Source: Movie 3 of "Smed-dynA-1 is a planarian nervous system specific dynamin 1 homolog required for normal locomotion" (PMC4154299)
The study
The authors identify the dynamin genes of the freshwater planarian Schmidtea mediterranea, map where they are expressed, knock each down by feeding worms double-stranded RNA, and examine survival, regeneration and behaviour. Dynamins are GTPases that separate vesicles from the plasma membrane, including during synaptic vesicle recycling.

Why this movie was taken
It is part of a set of close-up recordings comparing how control(RNAi), Smed-dynA-1(RNAi) and mianserin-treated worms move. Worms move freely in a petri dish under a stereo microscope. Greyscale, single panel, no fluorescent marker; worms appear bright on a dark background. Acquired at 5 frames per second; the clock at top left gives real time, 0.0 to 27.0 (seconds). Scale bar 1 mm. More than one worm can be in view.

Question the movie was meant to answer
How does a worm given this treatment move, and do its body shape and outline change as it travels?

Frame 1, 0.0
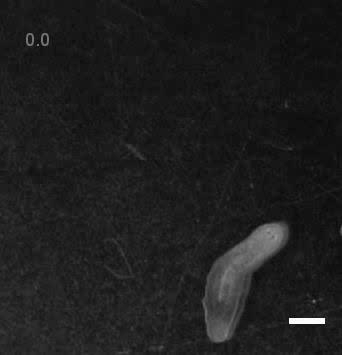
The subject is a planarian, a flatworm about 4 mm long, bent at mid-body. Two eyespots mark the head, and the pale lengthwise streak behind the bend is probably the pharynx, the muscular feeding tube.

A healthy planarian glides: cilia on its ventral epidermis beat against a layer of secreted mucus and carry the body forward with little change in outline. Beneath the epidermis, circular, longitudinal and diagonal muscle fibres steer and shape the body, under control of the brain and paired ventral nerve cords. Other work shows that serotonergic signalling supports ciliary beating, and that worms with failing cilia fall back on muscular waves or inching. Dynamin pinches vesicles off the plasma membrane, so its loss could disturb transmitter release, but also membrane traffic in epidermal or gland cells. The movie tests whether this worm glides or relies on muscle.

For now, the worm holds a sharp turn, so longitudinal muscle is probably shorter on the inner side of the bend. It looks rather broad for its length, and the posterior margins are uneven, with a small bump on one side and a fold-like line along the other, hinting at local muscle contraction or a raised edge. One still frame cannot show whether the cilia are driving it.

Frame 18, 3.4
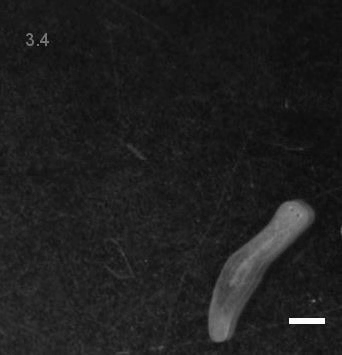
The worm moves its head forward mainly by changing shape: the tail tip stays in place while the head advances nearly 1 mm, so the body stretches from about 4 to 4.7 mm and slims. Circular muscle probably squeezes the fluid-rich, nearly constant-volume tissue lengthwise as longitudinal fibres relax, with the tail held by mucus or adhesive secretions. Cilia-driven gliding would carry head and tail together, so this looks more like the extension half of an inching step.

The step is uneven. Until about 1.6 s the head barely advances and stays broad while the trunk straightens and the pharyngeal region shifts forward; then the front end pushes out, and a narrow neck forms behind the head by 2.8 s. The marginal bump smooths out and the fold weakens, supporting contracted or slack body wall rather than a fixed lesion.

Cilia could still be beating weakly, and a normal worm can also stretch. The next test is whether the tail is pulled up.

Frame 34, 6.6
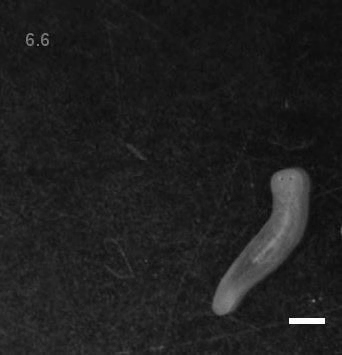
The worm completes the inching step: it now hauls its tail in behind an almost stationary head. From 3.6 to 4.4 s the tail advances about 0.5 mm and the body shortens from roughly 4.65 to 4.3 mm, as expected if longitudinal muscle contracts while the head end grips; the head still creeps forward by about 0.2 mm, so the grip is not complete. The rear flanks pucker into notches and folds until about 5.0 s, supporting the idea that the earlier bump was body wall gathered by contraction.

The second extension follows quickly. Between 5.0 and 5.6 s the head pushes out about 0.5 mm and bends to the worm's left, probably through stronger longitudinal contraction on that side, while the tail barely moves and the folds smooth out. By 6.6 s the pharyngeal region has moved further forward between two slow-moving ends, as the trunk catches up.

These alternating anchors make muscle the main visible driver. Weak ciliary thrust could still contribute, and the movement alone does not identify which cells the treatment affects.

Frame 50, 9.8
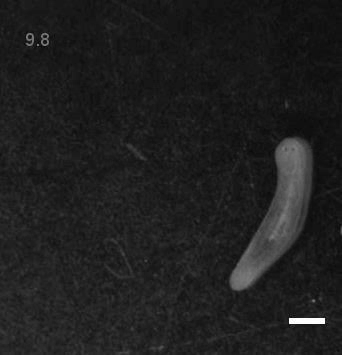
The worm finishes its second inching step and starts a third, so the movement now looks like a repeating muscle cycle. From 6.6 to 7.6 s the tail moves up about 0.7 mm while the head stays put and broadens, and the end-to-end distance falls from roughly 4.7 to 4.1 mm, as expected if longitudinal muscle shortens against a gripping front end. The left rear flank buckles into a notch during this pull and smooths out during the next extension, the third time wrinkling has tracked shortening.

By 8.2 s the anchors have swapped. The tail now holds still while the head rounds, narrows and advances about 0.75 mm by 9.8 s, restoring the 4.7 mm span.

Tail pulls begin about 3 s apart, so the nervous system probably still coordinates contraction rhythmically. Net progress is about 0.25 mm/s, whereas the control worm of this study glides at about 1.0–1.15 mm/s. Planarians are known to inch when their cilia fail, a gait called peristalsis, but also to "scrunch" as an escape response that does not depend on cilia (PMC6894859). Weak ciliary thrust or poor mucus is therefore one explanation and an escape gait another; the outline alone cannot separate them.

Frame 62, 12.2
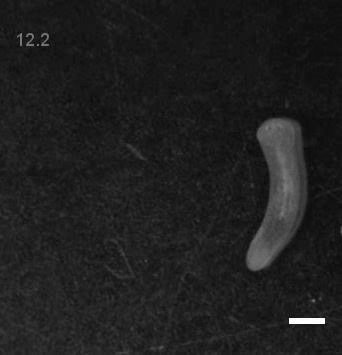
The worm makes its third tail pull, but this time contraction and extension overlap. The tail holds until about 10.2 s, advances roughly 0.55 mm by 11.0 s, then nearly stops; the end-to-end distance falls from about 4.7 to 4.3 mm, mostly by shortening and slightly because the body bends more. Meanwhile the head keeps creeping forward and swings to the worm's left, so the anchors alternate less cleanly than earlier notes implied. Longitudinal muscle probably shortens the rear while the front is still elongating, with stronger contraction along the left side making the turn. Weak ciliary thrust could add to the head's creep.

The right rear flank bulges at the bend first, then the left puckers at 11.0–11.4 s; both smooth out by 12.2 s, again fitting gathered body wall. The head advances another 0.25 mm by 11.8 s, then slows and broadens, perhaps to grip the dish before another pull. Pulls still start about 3–3.6 s apart, so the rhythm persists.

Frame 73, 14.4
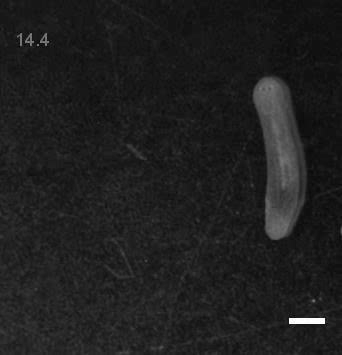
The worm makes a fourth tail pull, and this time its head never stops advancing. The tail holds until 12.6 s, travels about 0.9 mm by 13.6 s, then nearly stops, while the span falls from roughly 4.4 to 4.1 mm before recovering to 4.5 mm. Meanwhile the blunt head rounds and narrows, then speeds up from about 0.3 to 0.6 mm/s. Longitudinal muscle probably shortens the rear as circular muscle lengthens the front. The widening supports a contraction wave passing along the body rather than a strict swap of anchors: the head is broadest at 12.2–12.4 s, the middle of the body at about 13.3 s and the rear at 13.8–14.0 s. Cilia could be assisting, but the paused tail argues against steady gliding.

The pull starts about 2.4 s after the last, and the head covers 1.1 mm in 2.2 s, so the earlier 0.25 mm/s understates the worm's pace here.

The rear flanks become angular during the pull and stay slightly notched at 14.4 s. The dim rim beside the right margin is probably an optical effect, because the control worm shows it on the same side of the picture whichever way it faces.

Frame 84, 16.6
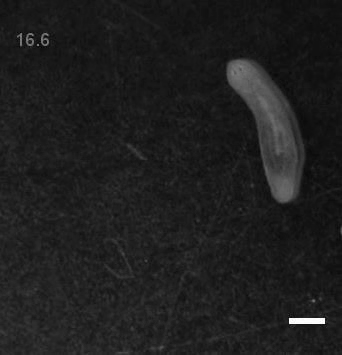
The worm makes a fifth tail pull and steers left as the contraction ends. First it stretches to about 4.7 mm; the head creeps only about 0.2 mm by 15.2 s and broadens, while the tail holds. That near-stall, with both ends almost still just before a pull, supports the idea that the broad head grips the dish, and again argues against steady ciliary gliding.

The tail then travels about 0.9 mm by 16.2 s and nearly stops, as longitudinal muscle probably shortens the trunk to roughly 4.1 mm and widens it around the pharynx. From 15.8 s the head swings left about 0.7 mm and narrows. Stronger contraction of left longitudinal fibres probably makes the sharp crease behind the head, which opens into a smooth curve by 16.6 s as the front lengthens.

Pulls still begin within about 3 s of each other. The widening again travels tailward, from the head at 15.2 s to the middle of the body at about 16 s and the rear at 16.4–16.6 s, as a contraction wave would. The rear flanks stay smoother than in earlier pulls, so puckering is variable.

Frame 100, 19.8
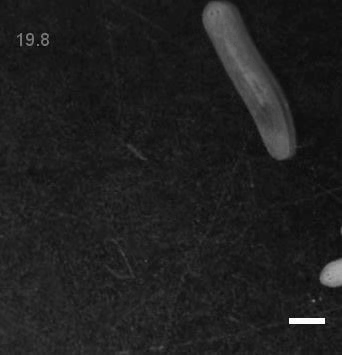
The worm completes a sixth tail pull, the clearest yet of the anchor-swapping kind, and straightens out of its left turn. The head first pushes out about 0.6 mm against a still tail, stretching the body to roughly 4.9 mm by 17.6 s, its greatest length so far. It then broadens and almost stalls, probably gripping, while longitudinal muscle draws the tail up. The tail travels about 1.1 mm by 18.8 s and the span shrinks to about 4.1 mm, but the head is already moving again before the pull ends. With the tail stopped, the head narrows and advances at about 0.8 mm/s, restoring the length. The widened region again passes from the head at 18.2 s to near the tail by 19.2–19.4 s.

This pull starts about 2.4 s after the last. Overall pace is nearer 0.45 mm/s, so larger steps, rather than obvious gliding, bring the speed.

A second worm's head enters after 19.2 s and advances at least 0.6 mm by 19.8 s, roughly 1 mm/s or more. That could be gliding or one fast extension; its tail must be seen to decide.

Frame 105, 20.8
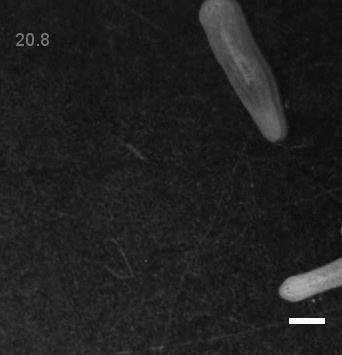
The first worm starts a seventh tail pull, again from a nearly stalled, broad head. The head advances only about 0.2 mm and widens, probably flattening to grip, while the tail holds until 20.2 s and then accelerates to cover about 0.5 mm by 20.8 s. The eyespot-to-tail distance falls from roughly 4.5 to 4.15 mm and the trunk widens, as expected if longitudinal muscle shortens it. The pull begins about 2.6 s after the last, so the rhythm holds.

The second worm behaves differently so far. Its head advances about 1.2 mm in 1 s with no stall, in nearly equal increments, and its front end keeps a fairly constant, narrow outline. With its earlier advance, that exceeds any single extension of the first worm, making steady cilia-driven gliding more likely. Its tail is still out of view, so a long muscular stretch is not excluded. If it is gliding and had the same treatment, ciliary function may be impaired unevenly between animals.

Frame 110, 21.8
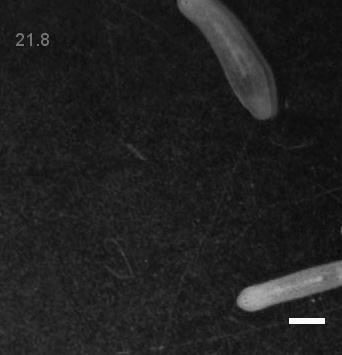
The second worm now looks like a glider. Its head advances another 1.2 mm in 1 s at a nearly even pace, making about 3 mm since entry without a stall. The pale streak behind it, probably the pharynx, stays about 2.4 mm from the head tip from 21.4 s to 21.8 s. The front half is therefore being carried along rather than stretched, as expected if ventral cilia drive it. Its tail remains out of view, but a single long extension is now unlikely.

The first worm completes its seventh pull by muscle. Its tail advances about 0.7 mm, almost all by 21.4 s, then stops, while longitudinal contraction probably shortens the eyespot-to-tail distance to about 3.7 mm. The head stalls until about 21.0 s, then swings left and pushes out about 0.65 mm, starting the next extension before the pull ends. The left rear flank puckers slightly.

So if both worms had the same treatment, it does not abolish gliding in every animal.

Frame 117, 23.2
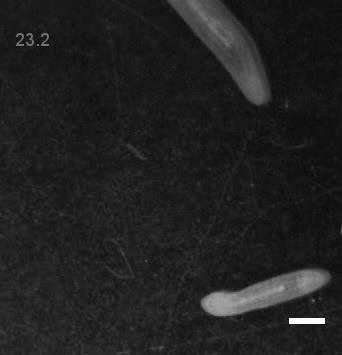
The second worm's tail comes into view and strengthens the case for gliding: from 22.8 to 23.2 s its head and tail advance together, each by roughly 0.2 mm, holding the body near 3.7 mm without a stretch or pull. The whole worm is carried along, probably by ventral cilia, though this full view lasts only 0.4 s. It is also slowing, from about 1.1 to 0.4 mm/s at the head, as it veers slightly left and then turns its head right. The crease on the right behind the head probably reflects longitudinal contraction there, so muscle steers on top of ciliary thrust. The head is already down to about 0.8 mm/s by 22.6 s, before the crease forms, so the slowing may be braking ahead of the turn rather than drag from the bend.

The first worm keeps inching. Its tail holds until about 22.8 s while the pharyngeal region moves forward and the rear slims; the tail then advances about 0.4 mm. This eighth pull begins roughly 2.6 s after the last, so the rhythm persists, although its head has left the view.

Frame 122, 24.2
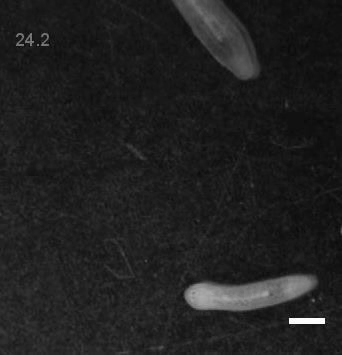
The second worm keeps its body near 3.7 mm while its head, pharyngeal streak and tail all advance about 0.4–0.5 mm, extending the brief tail-in-view evidence for cilia-driven gliding to a full second. The body slides through the turn: the right-side crease behind the head opens into a shallow bend that stays almost fixed on the dish as successive body regions pass it, probably because right longitudinal fibres relax at the front and contract further back. Speed falls to about 0.3 mm/s until 23.6 s, then recovers to roughly 0.6 mm/s, which fits turn-related braking but is still well below its speed on entry.

The first worm completes its eighth muscular pull. Its tail travels about 0.65 mm by 23.8 s, then nearly stops. The distance from pharynx to tail shrinks from about 1.9 to 1.3 mm while the rear widens and its left flank becomes angular, direct evidence that longitudinal contraction shortens this region, whereas the glider shows no comparable change.

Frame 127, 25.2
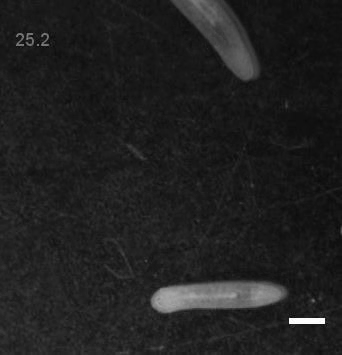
The second worm regains speed as it comes out of its turn, and its whole body accelerates together. Head, pharyngeal streak and tail each advance about 0.8–0.9 mm in 1 s, the head rising from roughly 0.85 to 1.1 mm/s, while length stays near 3.7–3.8 mm. No end waits for the other, so ventral cilia probably supply the thrust. The recovery supports turn-related braking rather than failing cilia. The right-side bend straightens, probably as right longitudinal fibres relax, and by 25.0 s the head veers slightly left, with a shallow hollow on that side suggesting that left fibres now contract.

The first worm is in the extension half of its cycle. Its tail stays put all second while the pharyngeal streak moves forward, lengthening the rear from about 1.3 to 1.7 mm. The rear slims and its angular left flank smooths out, as expected if circular muscle squeezes while longitudinal fibres relax. Over the same second, then, one animal is carried along and the other is stretched from a fixed tail.

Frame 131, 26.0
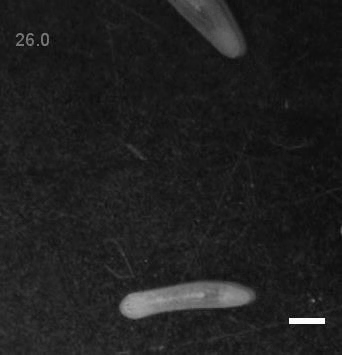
The second worm keeps gliding at full speed while veering left. Its head and tail each advance about 0.9 mm in 0.8 s, in nearly equal steps, and the pharyngeal streak keeps pace, so the body stays near 3.75 mm at roughly 1.1 mm/s. Ventral cilia probably supply the thrust, and stronger contraction of left longitudinal fibres probably makes the shallow hollow on that side. This gentle turn costs no obvious speed, unlike the earlier one. The slowing at 23 s was therefore not an inevitable result of bending; that turn was sharper, or the worm braked actively.

The first worm begins a ninth tail pull. Its tail barely moves until 25.4 s, then travels about 0.65 mm by 26.0 s, starting roughly 2.6 s after the previous pull. The rear shortens only slightly so far, because the pharyngeal region is still moving forward, so the extension overlaps with the pull. The stop-and-go tail still points to muscle.

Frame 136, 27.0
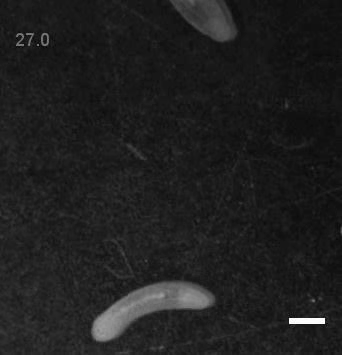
The second worm deepens its left turn without losing thrust. Its tail advances in even steps at about 1.1 mm/s and its head at roughly 1.0 mm/s, so although the straight-line span shrinks to about 3.6 mm, length measured along the curve stays near 3.7 mm. Left longitudinal fibres are probably shortening while ventral cilia keep pushing. The body now bends by roughly 40° in a smooth arc, without the earlier crease, so bending alone does not explain the slowing at 23 s; active braking there looks more likely.

The first worm completes its ninth pull: its tail covers about another 0.5 mm by 26.6 s, then stops dead, and the pharynx-to-tail distance shortens slightly as longitudinal muscle probably contracts.

The movie ends with two gaits in one dish: muscular inching with a rhythmic 2.4–3.6 s cycle, and apparently ciliary gliding. If both worms had the same treatment, its effect is variable or gliding is intermittent; these outlines cannot show whether cilia, mucus or nervous control differs.

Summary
Planarians can travel by beating ventral cilia against secreted mucus, or by body-wall muscle stretching and shortening the body between temporary grips. The first worm mainly used muscle. From 0.0 to 27.0 s it made nine tail pulls, starting about 2.4–3.6 s apart. In each cycle the head advanced while the tail held, stretching the body to about 4.5–4.9 mm. The tail then caught up, shortening it to about 4.0–4.4 mm. Circular muscle probably drives the extension and longitudinal muscle the pull. Early steps swapped anchors fairly cleanly; from about 10 s, head advance and tail pull often overlapped. Between about 12 and 20 s a widened region passed from head to tail in roughly 1–2 s during each pull, the mark of a travelling contraction wave. Its pace rose from about 0.2 to 0.45 mm/s.

A second worm entered after 19.2 s. Its head, pharyngeal streak and tail moved together from 22.8 s, with body length steady at 3.7–3.8 mm, so ventral cilia probably carried it. It slowed from about 1.1 to 0.3 mm/s around a sharp turn (22–23.6 s), then regained about 1.1 mm/s.

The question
The movie clearly shows how each animal moves. The first inches, and its outline changes every cycle: it slims in extension, broadens in contraction and sometimes puckers along the rear flanks (0.0–9.8, 15.2–16.2, 17.6–19.8, 23.2–25.2 s). The second keeps a smooth outline and nearly constant length, apart from bending to steer (22.8–27.0 s).

Comparison with the study's other recordings makes this almost certainly Movie 3, whose legend describes musculature-driven locomotion of a smed-dynA-1(RNAi) worm and says such worms mix ciliary and muscular gaits. In those recordings the control glides at about 1.0–1.15 mm/s with a nearly constant length once under way. Another smed-dynA-1(RNAi) worm glides at only about 0.2 mm/s, and the mianserin-treated worm inches with larger length changes, about a third of its length against 10–20% here. The second worm here thus moves at control speed; its treatment is not stated. A few worms cannot give a frequency, and cilia and mucus were not seen directly.

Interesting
1. The two gaits share one dish. Knockdown may vary between worms, or one worm may switch between gaits over time. The difference in gait is well supported; the cause is a guess. Tracking individuals for longer, imaging their cilia and mucus, and then measuring transcript in each would test it.

2. The inching rhythm persists through turns, and the head often broadens and stalls before a pull. Planarians have two muscular gaits: peristalsis when cilia fail, and scrunching, a cilia-independent escape response. In this species peristalsis runs at about 0.26 cycles/s with 23% length change and scrunching at about 0.4 with 40–50% (PMC6894859). This worm's small length changes and head-to-tail wave favour peristalsis, though its rate, about 0.37 cycles/s, is nearer scrunching. I am confident of the rhythm, less so of the gait's name or the grip. Substrate-force imaging, direct imaging of ciliary beating and cutting the nerve cords behind the brain would test them.

3. The gliding worm began to slow before its sharp turn, but hardly slowed in the later, smoother bend, and the control worm turned without slowing. Ciliary beating may be actively reduced, or the crease may add drag. This is one event, so confidence is low. High-speed imaging of ventral cilia during many turns, with particle tracking, could separate these.

